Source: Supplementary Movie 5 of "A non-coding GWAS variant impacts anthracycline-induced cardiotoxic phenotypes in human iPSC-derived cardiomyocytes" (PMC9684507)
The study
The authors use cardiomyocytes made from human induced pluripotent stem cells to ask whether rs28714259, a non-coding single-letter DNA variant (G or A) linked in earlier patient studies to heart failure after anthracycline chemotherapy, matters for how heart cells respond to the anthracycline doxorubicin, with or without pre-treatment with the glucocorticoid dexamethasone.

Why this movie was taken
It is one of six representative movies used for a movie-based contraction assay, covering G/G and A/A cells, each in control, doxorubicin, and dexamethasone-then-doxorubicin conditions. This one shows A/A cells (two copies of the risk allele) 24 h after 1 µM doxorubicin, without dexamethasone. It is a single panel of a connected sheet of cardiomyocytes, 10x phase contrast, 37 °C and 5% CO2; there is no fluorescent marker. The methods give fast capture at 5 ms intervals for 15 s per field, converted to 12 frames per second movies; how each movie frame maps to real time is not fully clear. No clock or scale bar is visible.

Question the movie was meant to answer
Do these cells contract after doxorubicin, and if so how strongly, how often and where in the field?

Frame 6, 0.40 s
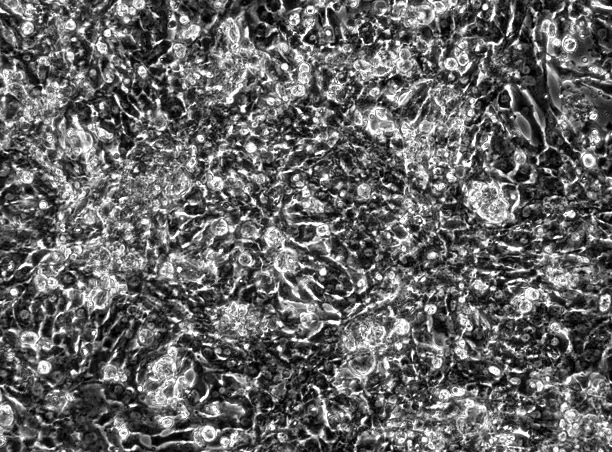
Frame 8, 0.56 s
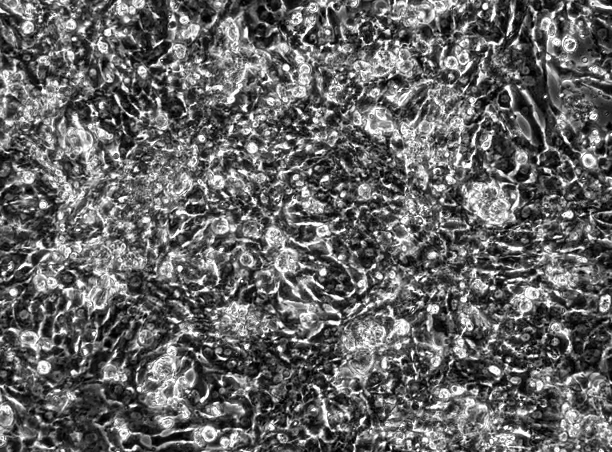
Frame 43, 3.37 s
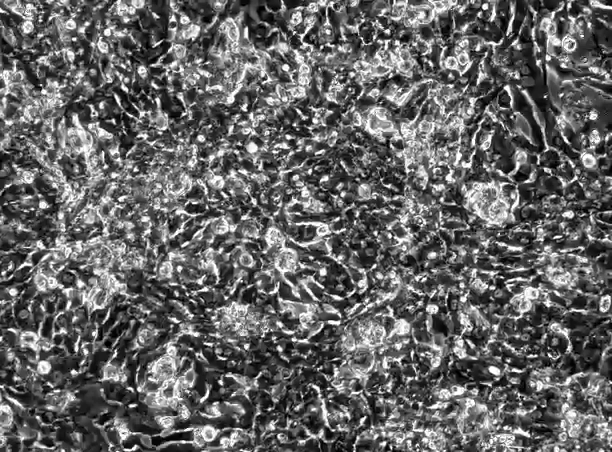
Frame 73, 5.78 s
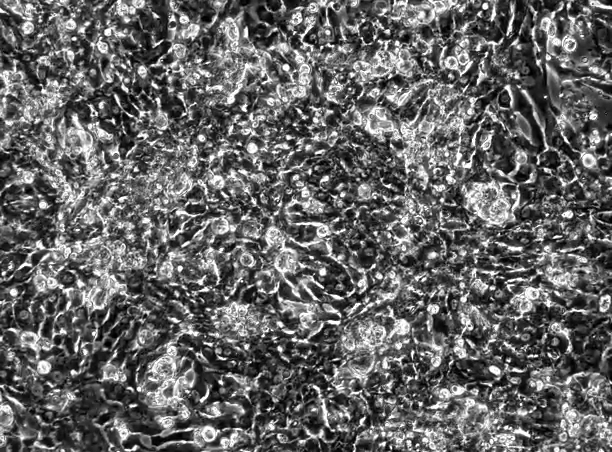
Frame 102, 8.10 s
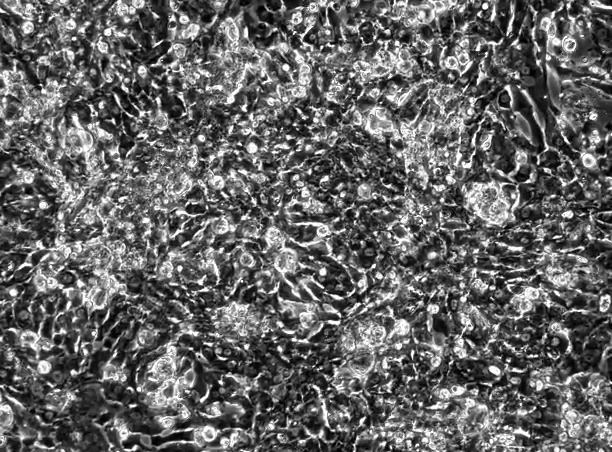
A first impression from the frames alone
Sheet beats come in short-long pairs, and the short gap usually follows the beat in which the domed body makes its late shift. Seen: the onset times in the notes give intervals that mix 6, 7 and 8 frames (about 0.48, 0.56 and 0.64 s). A strictly regular beat sampled at this spacing could give only two neighbouring values, so the mix of 6 and 8 is not explained by coarse timing alone. Of the 12 complete pairs starting with a dome-shift beat, 9 run short then long and 3 run long then short. The notes put the variation down partly to frame spacing and did not see this order. The kymograph supports it: the dome's held state ends at the next sheet beat, and its duration varies with the interval. Inference: this may be mild interval alternans or a bigeminy-like rhythm. One possibility is that a few late-activated cells at the mound sometimes re-excite the sheet early (reflection or a coupled extra beat). Another is two interacting pacemakers. The link to doxorubicin or genotype is unknown. The main weakness is that onsets were scored to one frame, so alternate beats with a slower first movement could mimic a one-frame alternation.

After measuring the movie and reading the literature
Heart-cell sheet beats in alternating short-long gaps
In one 15-second movie, a sheet of human heart cells treated with doxorubicin beats in mostly alternating short (about 0.5 s) and long (about 0.63 s) gaps, and a small spot that shifts on exactly every second beat is not strictly tied to that order.

A sheet of spontaneously beating heart cells normally follows one pacemaker. The first reader saw that this A/A, doxorubicin-treated sheet beats in short-long pairs, and thought the short gap usually follows beats in which a dome beside a granular mound makes a late shift.

First, what could not be tested: the cause. There is no voltage, calcium or perturbation, only one 15 s field, and no original capture times.

The alternation is seen. Timing 26 beats to a fraction of a frame, with the dome masked, gives gaps of 6.0 to 8.4 frames, about 0.48 to 0.67 s. Of 24 neighbouring pairs, 21 switch between short and long (shuffle p 0.0004). Synthetic regular beats timed the same way spread by less than 0.1 frame, against 0.74 here, and the untreated A/A movie at the same frame rate is regular. A frame-timing artefact is therefore unlikely. A regular clock with independent jitter is disfavoured by the switching count (p 0.012) but not excluded by two other statistics (p 0.065 and 0.07).

The dome is striking. It holds its shifted state after 13 of 13 odd beats and 0 of 12 even beats, the only strong half-rate spot in the field. Its link to the sheet's order is unresolved. The reader's 9 of 12 pairs is right, and gaps are shorter after dome-on beats (shuffle p 0.016), but a sign test gives p 0.15. The shuffle ignores serial dependence, and a surrogate test meant to correct this had no power, so I discard it. What can be said is that strict locking fails: in 3 of 12 pairs the order reverses while the dome keeps its parity. This also argues against the dome skipping beats because they arrive early. The dome's latency does not predict the next gap (n 13, p 0.33).

All regions share one series, and short and long beats spread alike, by a test that recovers injected delays of about 0.1 frame in two tiles. I infer that the rhythm is set upstream of the field, about as likely as not; a loose influence of the spot stays open.

The paper reports mean amplitude and rate; its Fig. 3g plots uneven doxorubicin traces without analysing them. The nearest known work explains bigeminy by phase resetting in human cardiomyocyte spheroids (PMC12900431). What is left is a spontaneous example with a 2:1 spot beside it: a new case of a known kind. None of the 5 other movies shows it clearly, so nothing links it to drug or genotype.

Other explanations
- Frame-time or scoring artefact, about 8%. For: conversion poorly described, duplicates in other movies. Against: no near-duplicates here; synthetic regular SD below 0.1 frame and a regular A/A control; 3 of 102 single active-frame phase estimates are off by more than 0.6 frame. True capture times were not available.
- Regular pacemaker with independent beat jitter, about 15-20%. For: lag-1 p 0.065, zigzag p 0.07. Against: switching p 0.012, lag-2 p 0.041.
- Late dome activation advancing the next sheet beat (reflection, coupled extra beat), about 20%. For: 9 of 12 pairs, gaps 0.72 frame shorter after dome-on beats, shuffle p 0.016. Against: strict locking fails in 3 of 12 pairs; sign test p 0.15; latency does not predict the gap (n 13, p 0.33). Loose or intermittent coupling remains open.
- Dome failing because some beats come early: disfavoured, as its parity holds when the order slips.
- Whole-sheet strong-weak alternans: not supported; amplitude and duration against previous interval r 0.30 (p 0.15) and -0.22 (p 0.31), with coarse sampling.

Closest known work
- Nearest: PMC12900431 (opened): phase resetting in human iPSC cardiomyocyte spheroids; modulated parasystole explains bigeminy and N:M locking. Same: short-long patterns from interacting oscillators. Differs: optogenetic stimulation and patient ECGs. Left as new: a spontaneous, slipping short-long rhythm in a doxorubicin-treated sheet, alongside a spot that follows 2:1.
- PMC11666346 (opened): isoproterenol-induced strong-weak alternans in hiPSC-CM, defined at constant rate; amplitude, not interval.
- PMC3390356 (opened): imposed cycle-length oscillation in rat monolayers and guinea pig hearts drives APD/calcium alternans, with phase reversals; paced.
- PMC4452796 (opened): variable intervals and several activation sites in rat monolayers; no alternation in the passages read.
- PMC6403385 (opened): positively correlated consecutive intervals in hiPSC-CM aggregates, the opposite sign.
- PMC9541716, PMC8802108 (opened): complex or drug-induced irregular beating; no period-2 rhythm in the passages read.

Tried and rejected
- Discarded test: I ran an AR1-surrogate test of the dome link (p 0.27; 0.25). A power check shows it rejects in 0 of 20 simulations with strict dome locking, and 40% with a weak link, so it says nothing about the link.
- Strict dome locking: rejected by 3 of 12 reversed pairs. Loose coupling: neither shown nor rejected.
- Dropped or duplicated frames: not supported.
- Different spread on short and long beats: none in tiles or upstroke patterns; sensitivity checked by injection in 2 tiles.
- Amplitude or duration following the previous interval: not significant.
- Half-rate spots elsewhere: Movie 4 none, Movie 6 a small weak one (t 4.8, 176 px; here 12.2, 1340 px), not followed up; other movies not mapped.
- A first threshold timing gave CVs of 5.7% (Movie 6) and 15.7% (Movie 3); template fits give 2.7% and 4.1%, so threshold values overstate irregularity where sampling is coarse or frames repeat.

